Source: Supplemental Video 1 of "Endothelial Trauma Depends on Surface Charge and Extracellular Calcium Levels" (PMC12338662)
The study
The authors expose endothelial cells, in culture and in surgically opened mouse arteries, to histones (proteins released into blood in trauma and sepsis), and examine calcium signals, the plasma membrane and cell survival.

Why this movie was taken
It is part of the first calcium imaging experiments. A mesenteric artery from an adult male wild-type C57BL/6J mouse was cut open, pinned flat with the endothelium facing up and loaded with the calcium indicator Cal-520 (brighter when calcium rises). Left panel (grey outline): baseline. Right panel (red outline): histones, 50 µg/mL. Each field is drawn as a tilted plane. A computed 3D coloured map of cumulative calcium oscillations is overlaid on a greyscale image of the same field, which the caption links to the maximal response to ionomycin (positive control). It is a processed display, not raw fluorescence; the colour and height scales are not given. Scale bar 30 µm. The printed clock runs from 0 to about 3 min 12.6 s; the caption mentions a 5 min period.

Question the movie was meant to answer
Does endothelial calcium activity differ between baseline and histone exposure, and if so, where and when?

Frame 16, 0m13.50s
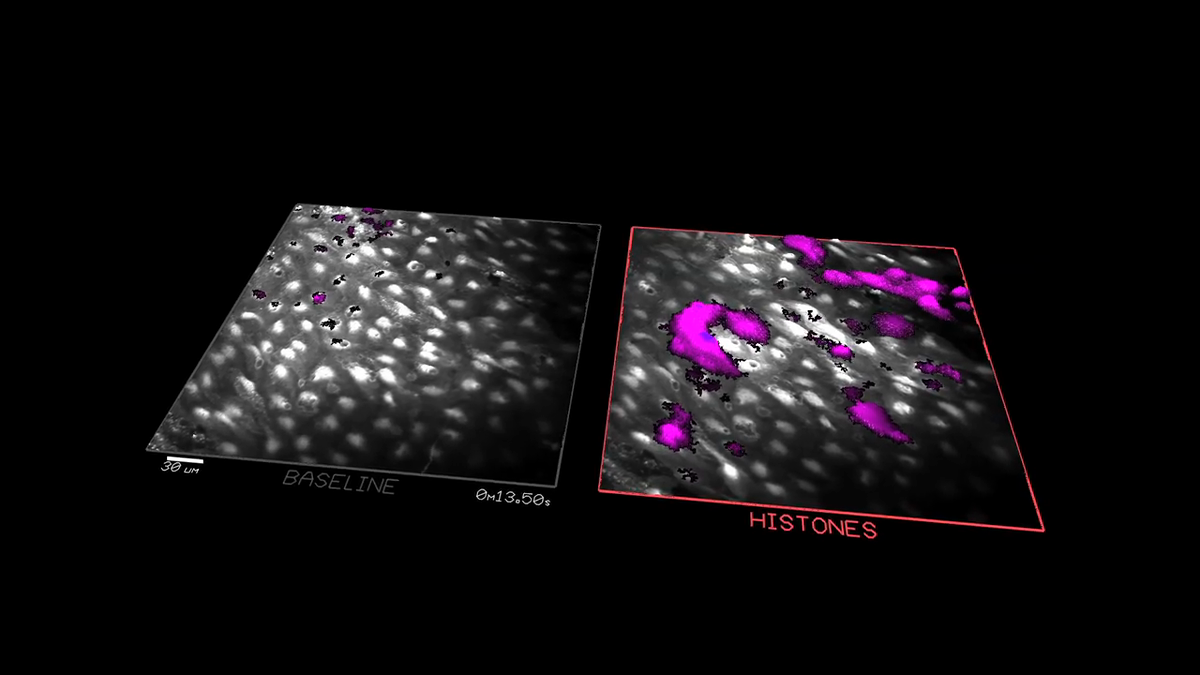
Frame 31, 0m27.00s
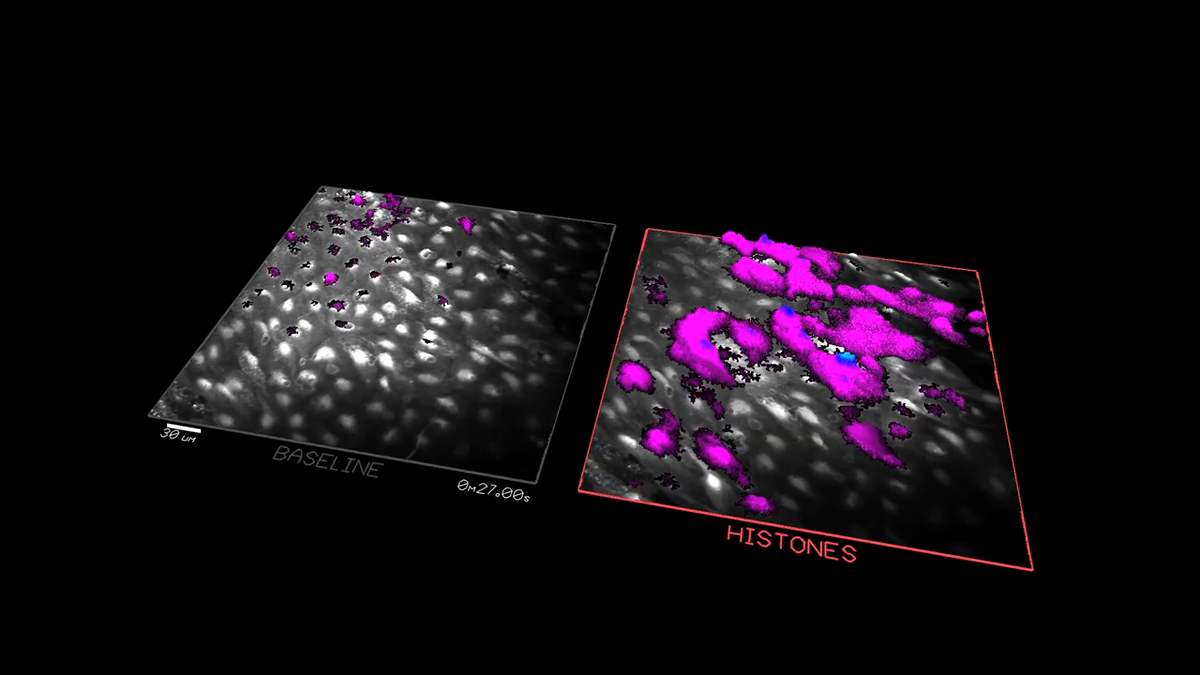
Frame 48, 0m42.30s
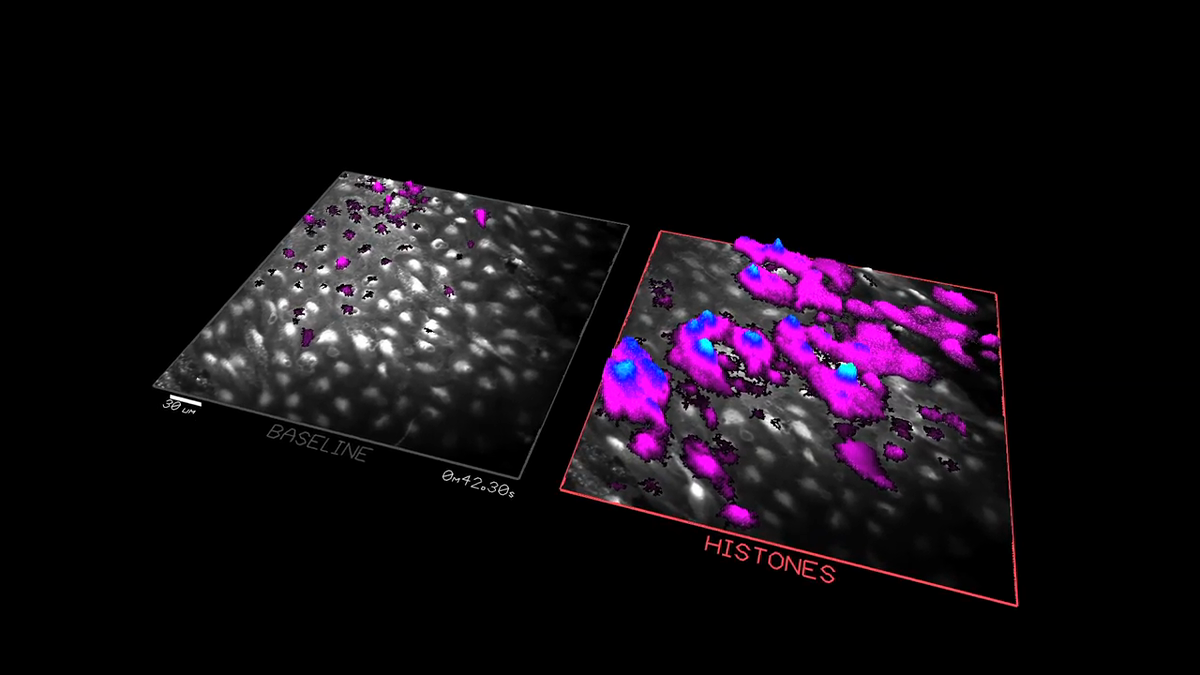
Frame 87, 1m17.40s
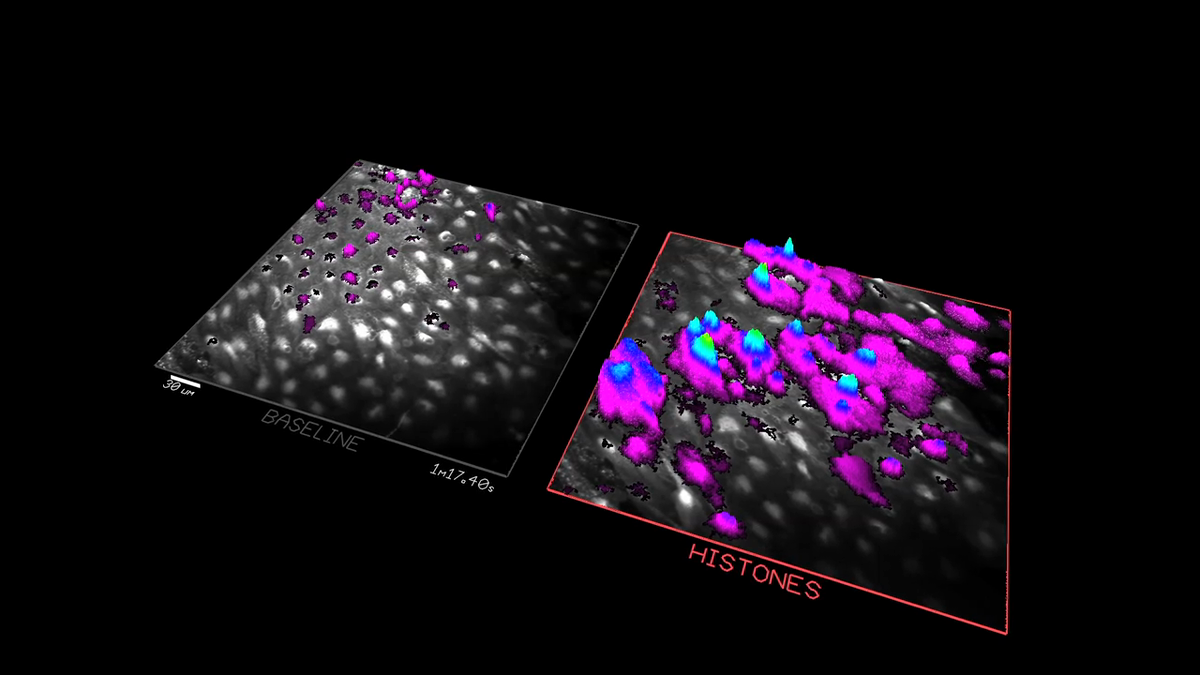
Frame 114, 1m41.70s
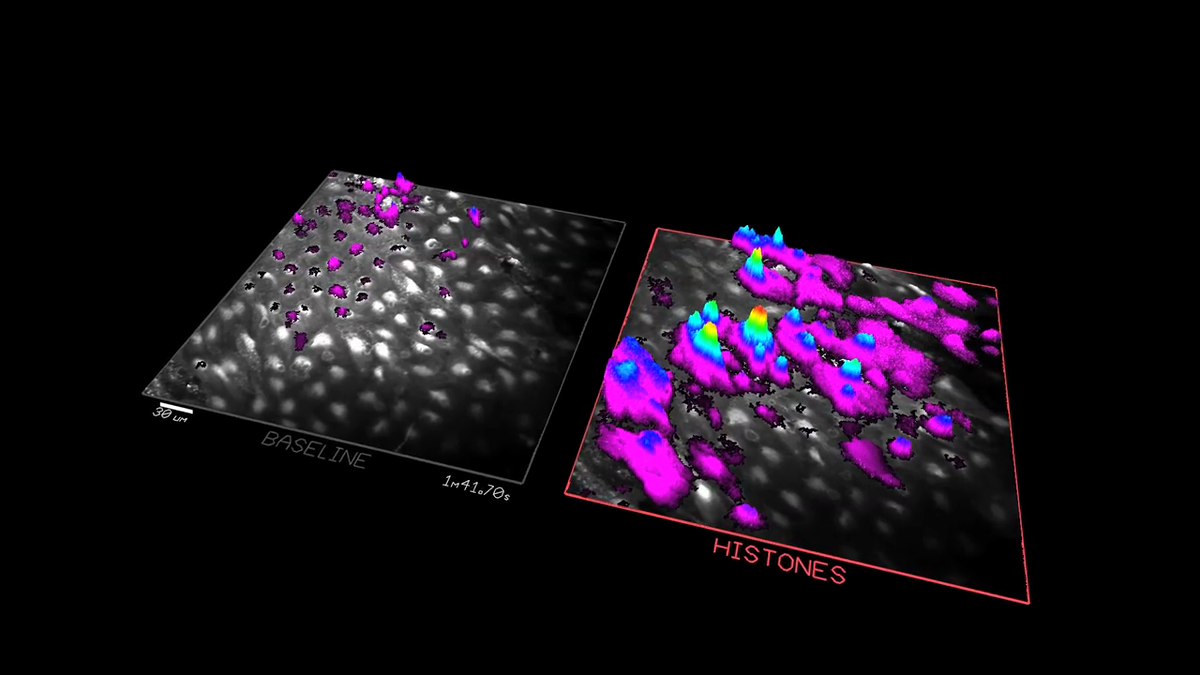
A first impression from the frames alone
A slow site fires three times about 90 s apart, and only the middle event spreads to neighbours. Seen: this site is already active by about 7 s, stays nearly unchanged, starts a multicellular patch at about 90-97 s, is silent again, then climbs at about 184-190 s without the patch widening. The gaps are about 85-95 s, roughly three times the crescent periods. Inference: it may be a slow pacemaker whose release crosses the threshold for relay only sometimes, for instance when neighbours have recovered or its own release is large. Local arrival of histones or a growing membrane lesion could explain the delayed spread but less easily the later confined event. Three events cannot establish a rhythm, and the map cannot prove that the same cell fires each time.

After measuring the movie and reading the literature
Three calcium bursts overlap at one artery spot
One spot in one histone-treated mouse artery lining was active in three short calcium episodes about 90 seconds apart, but only the first visibly began there; the other two appeared beside the spot and reached it 2 to 5 seconds later, so it does not look like a pacemaker.

The question was whether one spot in histone-treated artery endothelium is a slow calcium pacemaker whose middle beat alone spreads. What could not be tested comes first: the movie holds no raw traces, cell borders are not resolved, and this is one site in one artery with three events.

The tilted panel was flattened frame by frame. The grey image under the map is a still picture, so timing comes only from the cumulative map. Three steps are real, at 3-7 s, 90-98 s and 185-191 s, with flat intervals between. With the lean of the 3D peaks removed, the core lies within about 3 µm of the same place in 3 of 3 events. The middle event covers about 3,200 µm² around four nuclei, and those neighbours do not visibly respond again in the third: -0.003 in unsaturated pixels, against rises of 0.7-1.0 before. That part of the first reading holds.

Two parts do not. First, 3 of 3 events cover more than the core. The first sends a tongue to an upper cell; the third raises a border strip, 687 pixels against 75 in a control. Second, the core is the visible start in only 1 of 3 events, the first. The middle event appears just below the core at frame 101. The rims beside and above the core, where colour was not saturated, follow at 106-107, and the core's silhouette lifts only from 106. None of 200 bootstrap fits put the origin within 15 px of the core. The third event appears at the far end of the strip at frame 207, at its near end at 208 and in the core at 209. Here the silhouette test failed, so flat blue colour could still hide an early core rise.

The best-supported account is that three differently placed local events overlap here, and a cumulative display turns the overlap into an apparent repeating source. A follower cell that answers several neighbours is the main rival. A pacemaker with occasional relay is now unlikely, and two intervals are no rhythm. The clock also ends about 7 s after the third event begins. Mechanism is untested.

The paper reports irregular histone-evoked calcium rises and plots only end-point maps and area for arteries. The nearest paper opened, PMC4836367, already describes endothelial waves whose order changes and whose spread depends on how many cells fire together. All three panels of the Gd3+ film, baseline included, show isolated repeat sites, so repeat activity alone is not specific to histones. What is left is a modest new case under histones.

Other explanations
1. Responsive follower cell in the core that answers whichever neighbour fires, about 0.2. Fits the order in events 2 and 3 and a self-started event 1; needs raw traces to separate from plain overlap.
2. Slow pacemaker at the core with conditional relay (first reader), about 0.08. For: same base within 3 µm, three steps, quiet gaps, event 1 starts there. Against: visible start beside the core in 2 of 3 events, and in event 2 the core silhouette lifts about 5 frames after the first rise below it. Two gaps cannot show a rhythm.
3. Independent histone injury or flicker in single cells, coincident in place, about 0.08. For: irregular footprints; the authors favour fast irregular flickers. Against: ordered spread over several frames in event 2.
4. Display or motion artefact, about 0.03. Against: 7 changed px in a control interval and 1,568 in event 3 at the same threshold; no field-wide jump. The map's threshold still distorts onset times and hides weak events.
Late arrival of histones alone does not explain a site active at 3 s, quiet, then active twice more (inference).

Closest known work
Nearest: PMC4836367 (passages read), rat carotid endothelium. Same: local groups start waves that pass to neighbours; the order of activation between two cells changes between events; spread depends on how many cells fire together (one uncaged cell gives a small delayed neighbour rise, four recruit about 18); spontaneous single-cell events stay confined. Differs: acetylcholine or caged IP3, raw fluorescence, other vessel and species. Left as new: only that it is seen under histones, at one site in one artery.
PMC12243451 (passages read): IP3 uncaging in intact resistance arteries gives regenerative waves at about 73 µm/s. Same: cell-to-cell relay. Differs: the fronts here look slower, roughly 10 µm/s, a rough estimate from a thresholded map at 0.9 s per frame.
PMC10952239 (passages read): PAR2 waves from distinct clusters in intact vessels. Differs: agonist; no repeat-site analysis in the passages read.
PMC12338662 (source, passages read): irregular histone-evoked events; no cell-to-cell analysis found.
PMC6356355 (not opened, abstract opening only): histone-evoked oscillations in a pancreatic cell line.
The authors' earlier histone artery papers (refs 11, 18, 19) did not come up in the searches, so they may hold related traces.

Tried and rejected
Underlay as live fluorescence: it is static. Blue core after event 2 as proof that it led: blue is simply event 1 plus event 2. Patch area alone for event 3: mixed with the lean of 3D peaks, so replaced by control intervals and triangulated bases. Silhouette test in event 3: edge measure reversed sign as the core turned cyan, discarded. Automated step counts at every peak: contaminated by tall leaning peaks and duplicate maxima, so not used as a rate or null. The upper group at 26-46 s sent a tongue to the site without changing the core colour; colour was already saturated, so not used as evidence of refractoriness.

